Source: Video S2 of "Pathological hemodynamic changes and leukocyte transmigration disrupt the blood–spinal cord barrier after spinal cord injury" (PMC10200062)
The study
The authors give anaesthetised adult male mice a weight-drop contusion on the exposed spinal cord at T12, with the dura left in place, and image the dorsal surface of the living cord to study the blood–spinal cord barrier in the early period after injury.

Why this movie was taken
It follows dorsal ascending venules (dAVs), small veins that connect with the larger dorsal spinal vein, in the injury epicenter. It shows the same region as Video S1, which was taken immediately after injury, but several minutes later. Green is 150 kDa FITC-dextran injected intravenously, which labels the plasma; unlabelled blood cells can appear dark against it. The companion video was taken with a CCD camera by fluorescence microscopy, and this one appears to be the same kind of recording. Single view; the printed clock runs from 0 to about 34.7 s. Scale bar 500 µm. Mouse genotype and body temperature are not stated for this clip.

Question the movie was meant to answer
What are the blood flow and the plasma label doing in and around these vessels several minutes after the injury?

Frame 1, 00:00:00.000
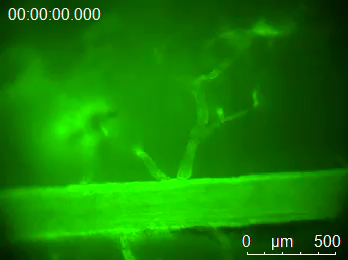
Dorsal ascending venules collect blood from the spinal cord and empty into the dorsal spinal vein, the wide trunk crossing this surface. Normally, endothelial cells sealed by tight junctions, supported by pericytes and astrocyte endfeet, keep a tracer as large as 150 kDa dextran in the plasma. Contusion can tear or loosen that wall, and clots, cell plugs or pressure from swollen tissue can slow drainage. The recording therefore asks two things minutes after the blow: does plasma stay inside, and does blood still move?

The dorsal vein is still filled with labelled plasma, and fine lengthwise streaks suggest streams of blood lying side by side, although a single frame cannot prove flow. The branched venule and its shorter neighbour keep distinct edges; their brighter margins around a duller interior probably reflect plasma along the wall and packed, unlabelled blood cells in the core. The venule to their left is different: its upstream part is lost in a diffuse cloud of dextran, most likely plasma that has leaked into or over the tissue. Dark patches within it may be extravasated red cells or clot. Out-of-focus light from deeper vessels adds haze, but hardly explains so local a cloud.

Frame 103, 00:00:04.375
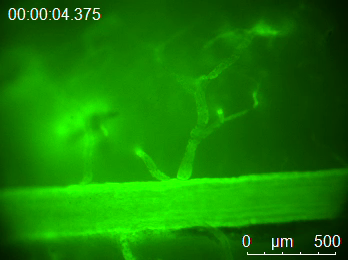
Blood is racing through the dorsal vein while one of its tributaries has almost stopped. The vein's streaks travel from the branched venule's side toward the left venule's side, at roughly 6–7 mm/s in the middle and more slowly near the walls, as expected for blood dragging on a vessel wall. A venule joining from the opposite side holds coarse speckle, dark cells separated by plasma, that creeps toward the vein at only about 7 µm/s and begins to move faster at about 4 s. Since the shared outlet is flowing, something local, such as a plug or poor inflow, must hold that venule back.

Leaked plasma shows no clear spread yet: the dextran cloud around the left venule keeps its extent over these four seconds. The dark patches in it also stay put, so they are not cells passing in the stream. Their branching outline could be tributaries packed with stalled red cells, but clot or spilled blood fits as well. The branched venule and its shorter neighbour gain no halo, and their grain rearranges too fast to follow, except in a thin feeder at the branched venule's fork, where cells drift toward the fork at about 0.15 mm/s.

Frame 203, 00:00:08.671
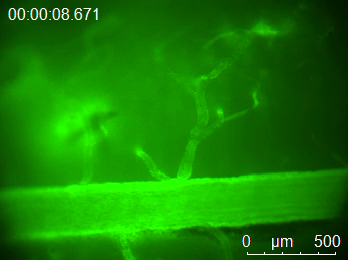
The nearly stopped venule on the opposite side of the dorsal vein starts to drain again. Its packed speckle moves toward the vein at about 50 µm/s just after 4 s, slows to about 20 µm/s between 5 and 6.5 s, then accelerates past 200 µm/s at about 7 s, after which single cells can no longer be followed. Such a halting start suggests a loose plug of cells giving way, or a returning pressure difference; the movie does not show which.

Leaked plasma begins to build up slightly. The dextran cloud around the left venule is about 1.5% brighter than in the first seconds, while label inside the dorsal vein does not rise, so a simple brightening of the whole image does not explain it. The dark, arm-like patches keep their shape and place.

The branched and shorter venules keep draining, with grain that is new from one moment to the next and cells in the thin feeder still moving toward the fork. The left venule's texture also flickers more than the equally hazy tissue beside it, so blood cells are probably moving there too, seen dimly through the haze.

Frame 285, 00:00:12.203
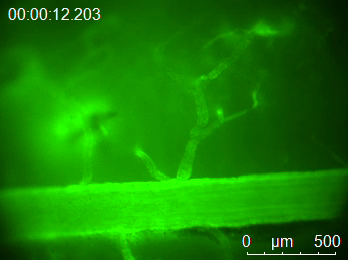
All the drainage that can be judged is now moving, and leaked plasma goes on accumulating slowly. The opposite venule, which had been almost still, now carries cells toward the dorsal vein too fast to follow one by one. The dorsal vein keeps its fast stream, about 6 mm/s in the middle, toward the left venule's side.

The dextran cloud is now about 3% brighter than in the first seconds and its brightest area has grown by about a fifth, while label in the dorsal vein has not risen. Continuing leakage from the left venule is the simplest reading; deeper vessels filling with plasma could add to it. The dark arms keep their place.

The shorter venule's bright upstream end stays compact. It is probably where the vessel turns down into the cord, so that we look along a deeper column of plasma; a leak there might have left a diffuse halo like the one on the left. Grain inside this venule and the branched one keeps rearranging within fixed walls as blood cells pass.

The left venule's texture keeps flickering above its surroundings, and its whole visible length begins to brighten at about 12 s, which may be a plasma-rich stretch of blood arriving.

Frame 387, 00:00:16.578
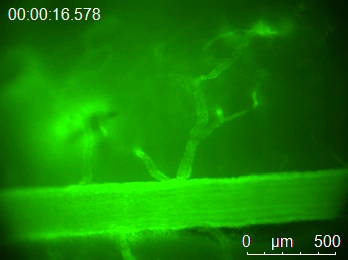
Leaked plasma keeps building up while drainage stays brisk. By nearly seventeen seconds the dextran cloud is about 4% brighter than at the start, and the surrounding tissue rises by about half as much, while label in the dorsal vein does not rise. The dark arms inside the cloud do not move.

The left venule is probably carrying blood. It stays slightly brighter along its length until about 13 s and then falls back, as a plasma-rich stretch passing through would do. Its lumen also flickers more than the flanking haze, and the same flickering band continues upstream past the dark arms, so the trunk is not plainly sealed where they meet. Faint lengthwise bands, brighter toward the margins and duller in the core, fit cells filling the centre. No cell can be tracked through the haze, so its speed stays unknown.

The dorsal vein still runs at about 6 mm/s in the middle, from the branched venule's side toward the left venule's side. Its streaks are clearest beyond the branched venule's junction and more mottled near the left venule, so the streaked stretch is the upstream one; uneven focus or mixing with incoming blood could cause the difference. In the thin feeder at the branched venule's fork, cells keep drifting toward the fork.

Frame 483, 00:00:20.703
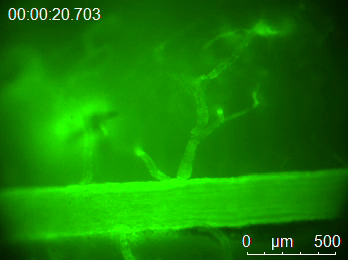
A small vessel beside the dark arms changes what it carries. The bright fragment gains label, holds a plateau from about 17.4 to 19.3 s, then loses about a third of its contrast within a fraction of a second. The left venule and branched venule keep their sharpness through this, so blur does not explain it well. A plasma-filled segment suddenly taking in unlabelled blood cells would, which suggests that flow around the left venule's upper end is unstable.

Leaked plasma continues to accumulate: the dextran cloud is now about 5% brighter than in the first seconds, and its brightest area about 40% larger, while label in the dorsal vein has slipped by about 1%. The dark arms stay in place.

The opposite venule has been draining fast, but by 20 s it is slow enough to follow again, at about 0.25 mm/s toward the vein. Grain keeps rearranging in the branched and shorter venules, and the dorsal vein still runs at about 6 mm/s in the middle, so the common outlet is open and any obstruction is local.

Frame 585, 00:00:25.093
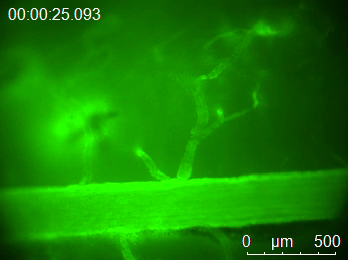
The opposite venule is slowing again although the vein it empties into is not. Its cells move at over 0.2 mm/s near 21 s, roughly 0.1 mm/s at 22 s, and about 50–90 µm/s by 24–25 s, always toward the dorsal vein. The dorsal vein still runs at about 7 mm/s in the middle, so its streaks fading and returning do not mean slowing. The fault is therefore in that venule or in the bed that feeds it.

The small vessel fragment beside the dark arms loses more label until about 22.5 s and then stays dim, so whatever replaced its plasma remains. The dextran cloud keeps brightening, to about 6% above the first seconds, and the dark arms do not move.

The branched venule's mouth is consistently brighter than the segment just upstream, with a rounded, plasma-bright margin around a duller core. The venule probably turns or widens there as it enters the dorsal vein, giving a deeper or slower pocket of plasma. The fine texture at the mouth and upstream keeps shifting, and cells in the thin feeder keep drifting toward the fork, which favours continued drainage. The left venule's lumen still flickers above its surroundings, so it probably still carries cells, at a speed that cannot be read.

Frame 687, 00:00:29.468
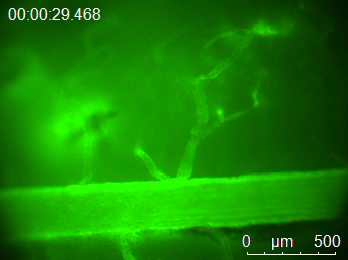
The opposite venule falls back into near-stasis. Its coarse speckle, clusters of unlabelled cells separated by plasma, moves toward the dorsal vein at about 50–90 µm/s at 25 s and only about 13 µm/s after 27.5 s. In uninjured mouse spinal cord, even capillaries average around 1 mm/s [PMC11014502], so this is close to a standstill. The dorsal vein goes on carrying blood past its mouth at about 7 mm/s in the middle, which rules out a blocked outlet and points to plugging or weak inflow upstream.

The left venule brightens along its length again for about a second near 27 s, as a plasma-rich stretch of blood could do, and its lumen keeps flickering above the haze. Slow or intermittent flow there is more likely than a stopped column. The dark arms stay fixed, and the fragment beside them stays dim.

The dextran cloud is now nearly 7% brighter than in the first seconds while label in the dorsal vein has fallen by about 1–3%, so plasma is probably still escaping. Haze beside the branched venule's upper bend has risen by about 9%; that may be a second, weaker leak or a deeper vessel filling.

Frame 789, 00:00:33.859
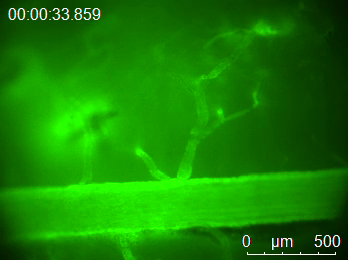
Leakage and a local stoppage now coexist with a fast common outlet. The opposite venule creeps toward the dorsal vein at about 13–20 µm/s, with one brief jump forward near 33 s, so its contents are loose enough to shift but are hardly draining. The dorsal vein's middle stream still runs at about 7 mm/s in the same direction, and grain in the branched and shorter venules still changes too quickly to follow. In the thin feeder at the branched venule's fork, cells still move toward the fork, now at about 0.1 mm/s.

The dextran cloud is about 8% brighter than in the first seconds and its brightest area about 65% larger, while label in the dorsal vein is about 2–3% lower. Plasma has therefore probably leaked throughout the recording, on top of a pool that was already there at the start. Haze beside the branched venule's upper bend has also risen, by about 12%, so that venule cannot be called leak-free.

The dark arms keep their place and the small fragment beside them stays dim. The left venule's flickering lumen continues past the arms, which makes it less likely that they block the main trunk; they could be clot, spilled blood or packed side branches.

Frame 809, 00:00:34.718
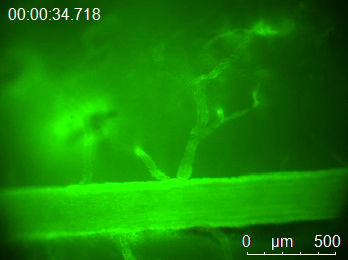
The injured bed does not change state in this last second. Plasma stays pooled around the left venule, with no sudden burst in the cloud, and the dark arms hold their place beside a still-dim vessel fragment. Slow accumulation is too small to see over so short a time.

Fine grain in the branched and shorter venules keeps rearranging within fixed walls, and the dorsal vein's lengthwise streaks shift again, so blood still drains past the damaged branch. The opposite venule's speckle is close to standing still after its brief jump. The left venule probably still carries some cells, but its speed remains unknown, and whether the arms are clot, spilled blood or packed side branches remains open.

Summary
Dorsal ascending venules drain the cord into the dorsal spinal vein, and their endothelial barrier normally keeps 150 kDa dextran in plasma. Here dextran already lies in a cloud around the upstream end of the left venule at 0 s, and the cloud slowly strengthens: by 34 s it is about 8% brighter and its brightest area about 65% larger, while label in the dorsal vein falls by 2–3%. Plasma is probably still leaking. Dark arms inside the cloud stay fixed, and a small vessel fragment beside them loses its label between 19.4 and 22.5 s.

The dorsal vein flows fast throughout, about 6–7.5 mm/s in the middle and slower at the walls, from the branched venule's side toward the left venule's side. The branched and shorter venules carry cells too fast to follow, apart from a thin feeder where cells drift toward the fork at 0.1–0.17 mm/s. The left venule's lumen flickers above its surroundings and probably carries cells. A venule on the opposite side is nearly stopped until about 4 s, drains fast from 7 s, slows from about 20 s and is nearly stopped again by 27.5 s.

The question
The movie answers much of it. Blood flow is fast in the outlet and uneven among its tributaries, and plasma label is outside the left venule and increasing. The companion clip of this region, taken immediately after injury, shows much slower flow: the dorsal vein at about 1 mm/s in the opposite direction, the shorter venule creeping at about 13 µm/s and the branched venule's lower trunk almost still. Flow has therefore sped up strongly in most vessels within minutes, and the vein has reversed. A glow at the left venule was already present in that clip, so the leak began earlier still. Not answered are the left venule's speed, whether the flow here exceeds the uninjured level, and whether brightening of deeper tissue is leakage or vessels filling, because there is no uninjured control and no depth information.

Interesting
1. One venule starts, drains and stops again within 30 s while the vein beside it never slows. A shifting plug of cells or unstable inflow could cause this. I am confident of the sequence, not the cause. Label platelets, leukocytes and red cells, and watch the feeding capillaries.

2. The dorsal vein runs in opposite directions in the two clips. Injury may have changed which end of the vein has the lower pressure. I am confident of both directions, but have only one animal. Record the vein continuously before and after injury, at a high frame rate.

3. Leakage is focal and continuing. The cloud surrounds one venule, whose junction lies roughly 470 µm from the shorter venule's, though haze beside the branched venule's upper bend also rises by about 12%. Fast flow returning to damaged walls could drive plasma out. Confidence in this cause is low. Measure flow and leakage together while slowing the flow, then stain the same venules for tight junctions and pericytes.

